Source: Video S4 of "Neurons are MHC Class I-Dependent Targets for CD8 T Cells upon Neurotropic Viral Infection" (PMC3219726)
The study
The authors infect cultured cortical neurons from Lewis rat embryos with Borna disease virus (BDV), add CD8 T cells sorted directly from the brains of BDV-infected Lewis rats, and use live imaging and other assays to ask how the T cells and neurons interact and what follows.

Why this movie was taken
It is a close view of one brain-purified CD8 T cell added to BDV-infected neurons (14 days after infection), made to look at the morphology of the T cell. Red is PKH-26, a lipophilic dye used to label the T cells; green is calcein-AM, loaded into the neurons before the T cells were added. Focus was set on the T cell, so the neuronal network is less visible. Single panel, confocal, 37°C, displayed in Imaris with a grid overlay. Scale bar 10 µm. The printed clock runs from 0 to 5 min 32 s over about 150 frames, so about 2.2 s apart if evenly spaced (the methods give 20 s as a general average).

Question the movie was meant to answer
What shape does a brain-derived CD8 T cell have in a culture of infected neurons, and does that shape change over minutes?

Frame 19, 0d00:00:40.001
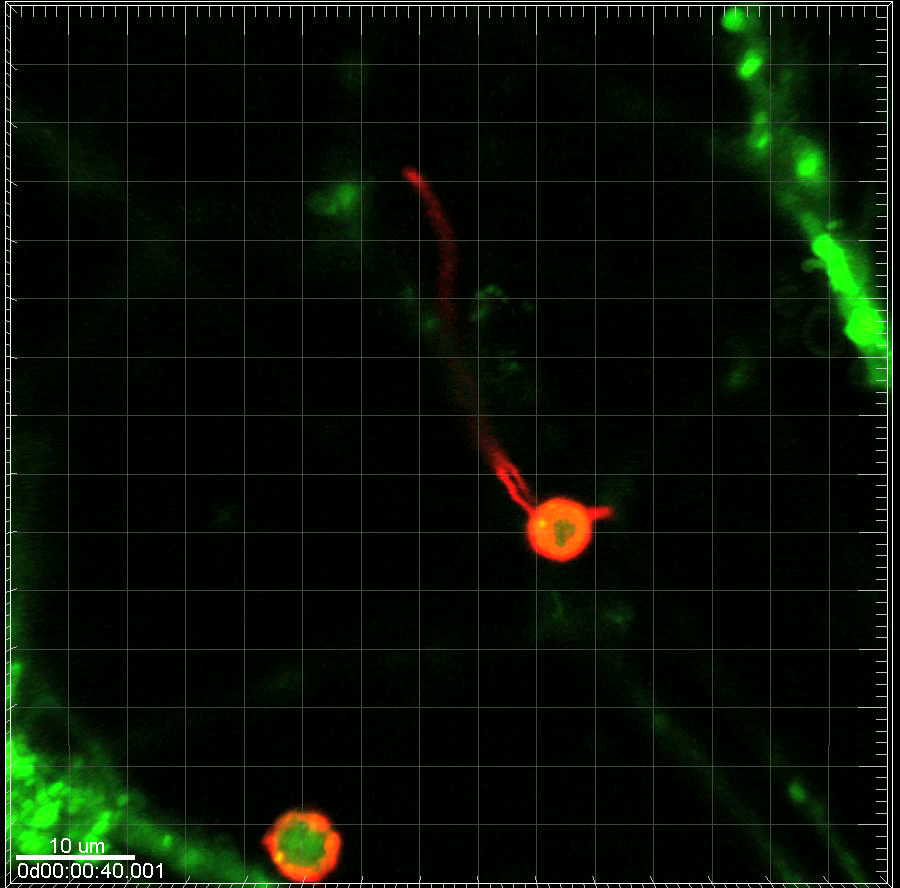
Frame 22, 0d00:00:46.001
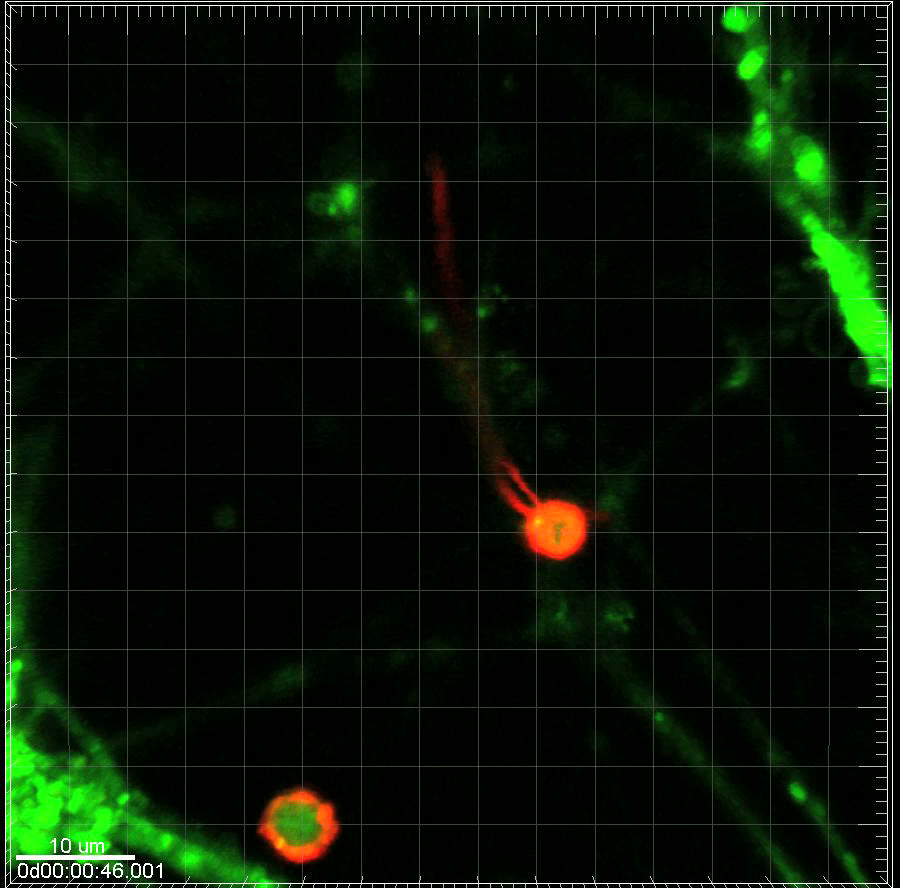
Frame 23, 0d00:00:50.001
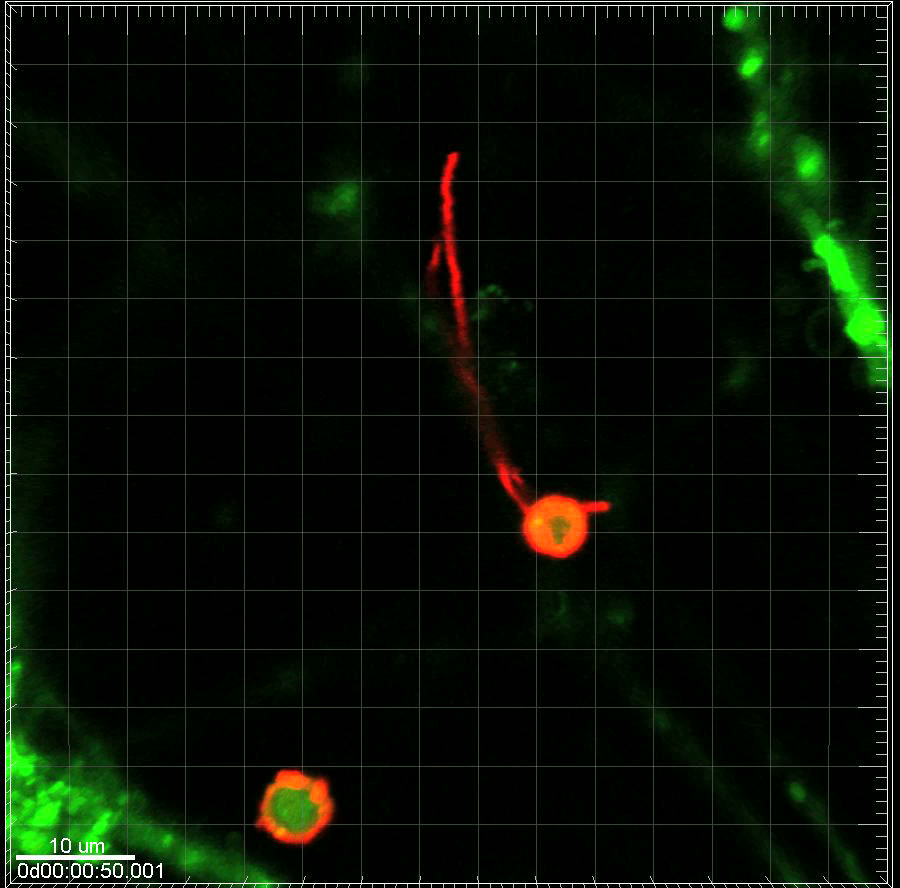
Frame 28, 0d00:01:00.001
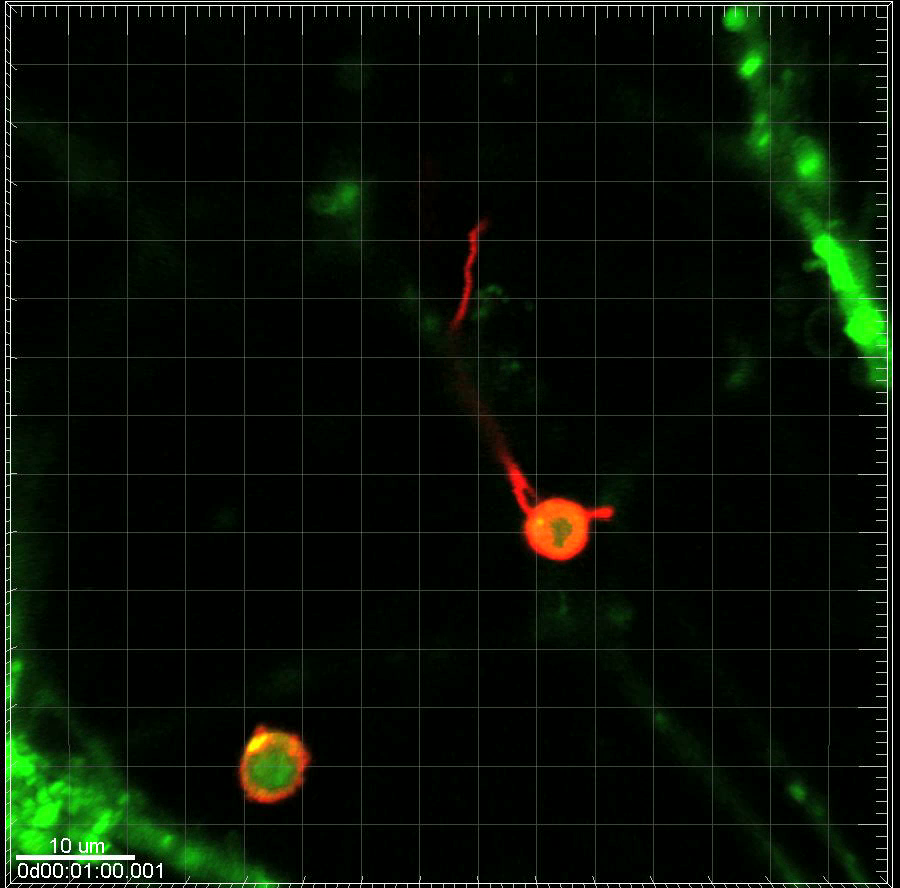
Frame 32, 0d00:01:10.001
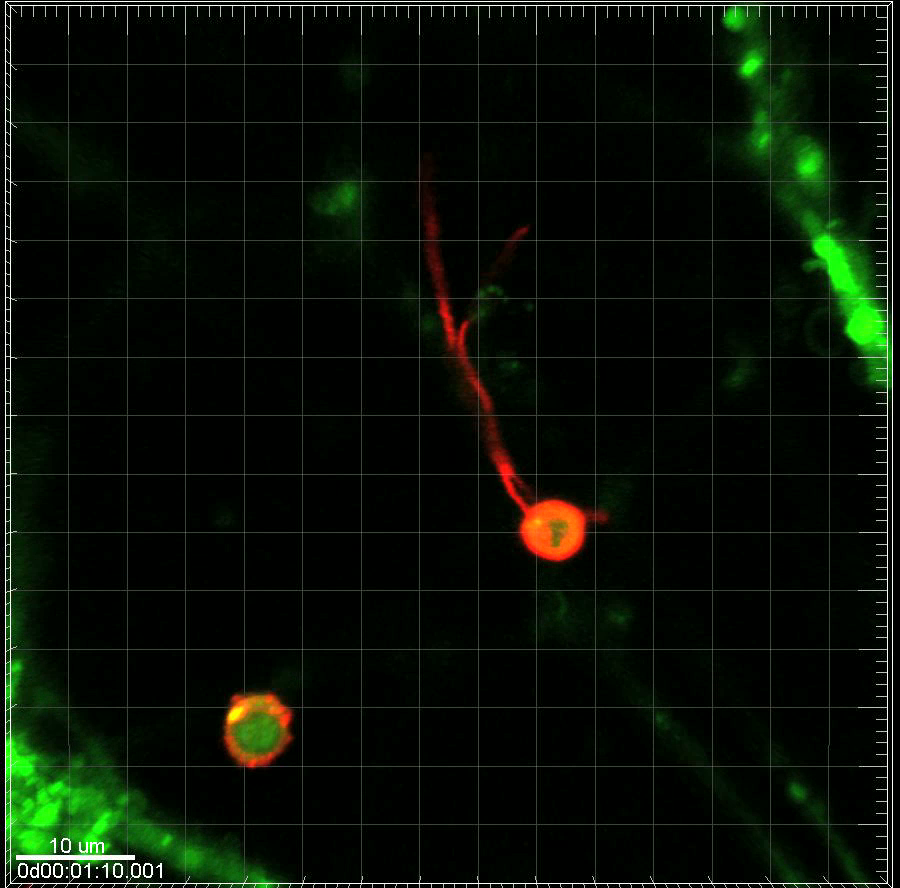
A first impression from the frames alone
The second T cell glides for over 2.5 min without sinking or steadily rolling, which simple drift does not explain. Seen: the round cell stays in the optical section from about 0:36 until it reaches the field edge after 2:52. It travels a nearly straight path at about 25 µm per minute. Its bright PKH-26/calcein cluster stays in or near the section for most of 0:58-2:20. Known: lymphocytes in still medium sink at roughly 1 µm per second, so a free cell should leave a confocal section within tens of seconds. A sphere carried by shear close to a surface usually tumbles, and at this speed it should turn over about once a minute. Inference: the cell was probably supported or tethered while sliding, perhaps on an unlabelled surface, a matrix layer or an out-of-plane filament, or it was crawling with little polarity. About 25 µm per minute is fast but within the upper range reported for T cells in tissue. Drift remains possible but deserves a real test.

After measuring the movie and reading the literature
A gliding T cell is probably carried by flow
A T cell that glides past for over two minutes moves in the same general direction as loose specks of debris in the same dish, so slow movement of the liquid is probably carrying it along an unseen surface rather than the cell crawling.

The decisive tests, fixed cells or cell-sized beads with the flow stopped or reversed, cannot be run on a movie, so the cause remains inferred.

The observation holds for the single cell reported. From frame 20 to 76 it covers 51.9 µm at 24.9 µm/min, almost straight (0.95), while its section stays 6.0-6.5 µm wide. A sphere could then have changed height by only about 1-1.5 µm (inference), so it was not sinking freely. It does turn: a bright cluster rotates about 110° in the image plane, vanishes and returns, and a side projection swings round. Sliding with slow turning fits better than forward rolling at short intervals, not at long ones.

The movie contains its own small tracers. All 13 linked speck tracks (about 10 particles) move upward, where shuffling gives half. Four of four seen while the cell was in view go up-left, within about 30° of its heading. The stage is steady and the attached cell stays put. Debris cannot crawl, so the medium is moving and probably carries the cell along a support. The reader was probably right about support and wrong that drift cannot drive it. Against this, two concurrent specks moved at 21-34 and two at about 107-112 µm/min, 6 of 26 unfiltered pairs pointed down, and late specks on the left veered away. Speck height is unknown.

Other movies show shared direction. In S1, 86 of 112 moving cell-windows agree with distant cells (null 52%), and the shared heading changes over minutes while neurons do not move; in S2, 23 of 24 (null 66%); in S3, 57 of 57, but heading hardly changes, so that movie cannot separate flow from chemotaxis. In S5 both incoming cells sweep leftward. S6 has too few cells, and one elongated cell there looks like a true crawler.

The full imaging Methods describe automatic tracking and no flow correction; Figure 3 plots the speeds. Part of the 'mobile' class in these example movies may therefore be carried cells, and 'arrest' may partly mean attachment. I do not extend this to all cells in Figure 3: 26 of 112 in S1 did not align, S2 drifts too, and the dependence on MHC class I could stand as adhesion.

Floating of suspension cells in dishes is known (PMC6706139). For the gliding cell the result is an ordinary flow artefact; the only new part is the warning about this paper's movies.

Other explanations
1) Active crawling with little polarity, about 12%: speed and straightness allow it. Against: round shape (eccentricity mostly 0.1-0.5), no leading edge on the path, projection swinging sideways, specks going the same way. An elongated cell in S6 that looks like a crawler (frames 10-50, 1 cell) shows what was not seen here. 2) Pulled on an unseen filament, about 4%: nothing red or green on the track, and no reason for specks to follow. 3) Free drift in mid-liquid, about 4%: needs upwelling to balance sinking for over 2 min. 4) Stage or focus drift: excluded. 5) Forward rolling under flow: pure rolling would be one turn in about 47 s (calculation from 0.42 µm/s and 3.1 µm radius); short-lag rim pattern favours sliding, but the cluster lay near the expected rolling pole for part of the time, so it is a poor marker.

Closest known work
PMC6706139 (opened) is nearest: suspension (Jurkat) cells float through the imaging dish unless held under agarose. Same phenomenon; it has no tracers, no neurons and no speed measurement. PMC8230032 (opened): leukocyte tethers need about 35 pN to form under shear; drag here is far less (my estimate, below 1 pN), so flow might align but not pull out the projections. PMC5349612 (search result only): rotation of cells rolling under flow. The McDole paper on T cell-extended processes did not come up in two searches. Left as new: only the check of this paper's own movies, that moving T cells share a heading that changes with time.

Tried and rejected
First speck search was swamped by green bleed-through, redone with neurites masked. First projection-angle measure followed grid lines and is void, redone on red minus green. Idea that the long projections of cell 1 lie along the flow: mean 112.7° against 112.4° in frames 20-76, and both turn leftward late, but no moment-to-moment link (Spearman 0.13, p 0.34), and in S5 the projection had retracted when the cells crossed; not claimed. Step-level alignment (S1 0.48, S2 0.45, S3 0.79, shuffle limits 0.14, 0.26, 0.74; 40-60 frames apart 0.06, 0.08, 0.69) and the 72, 68 and 91% path fractions count steps, not cells, so a check replaces them; S3 stays weak in both. S6: the detector mostly found frame-edge ticks and neuron overlap; by eye only about 2-3 T cells are seen, one elongated and slowly moving, so coherence cannot be tested.

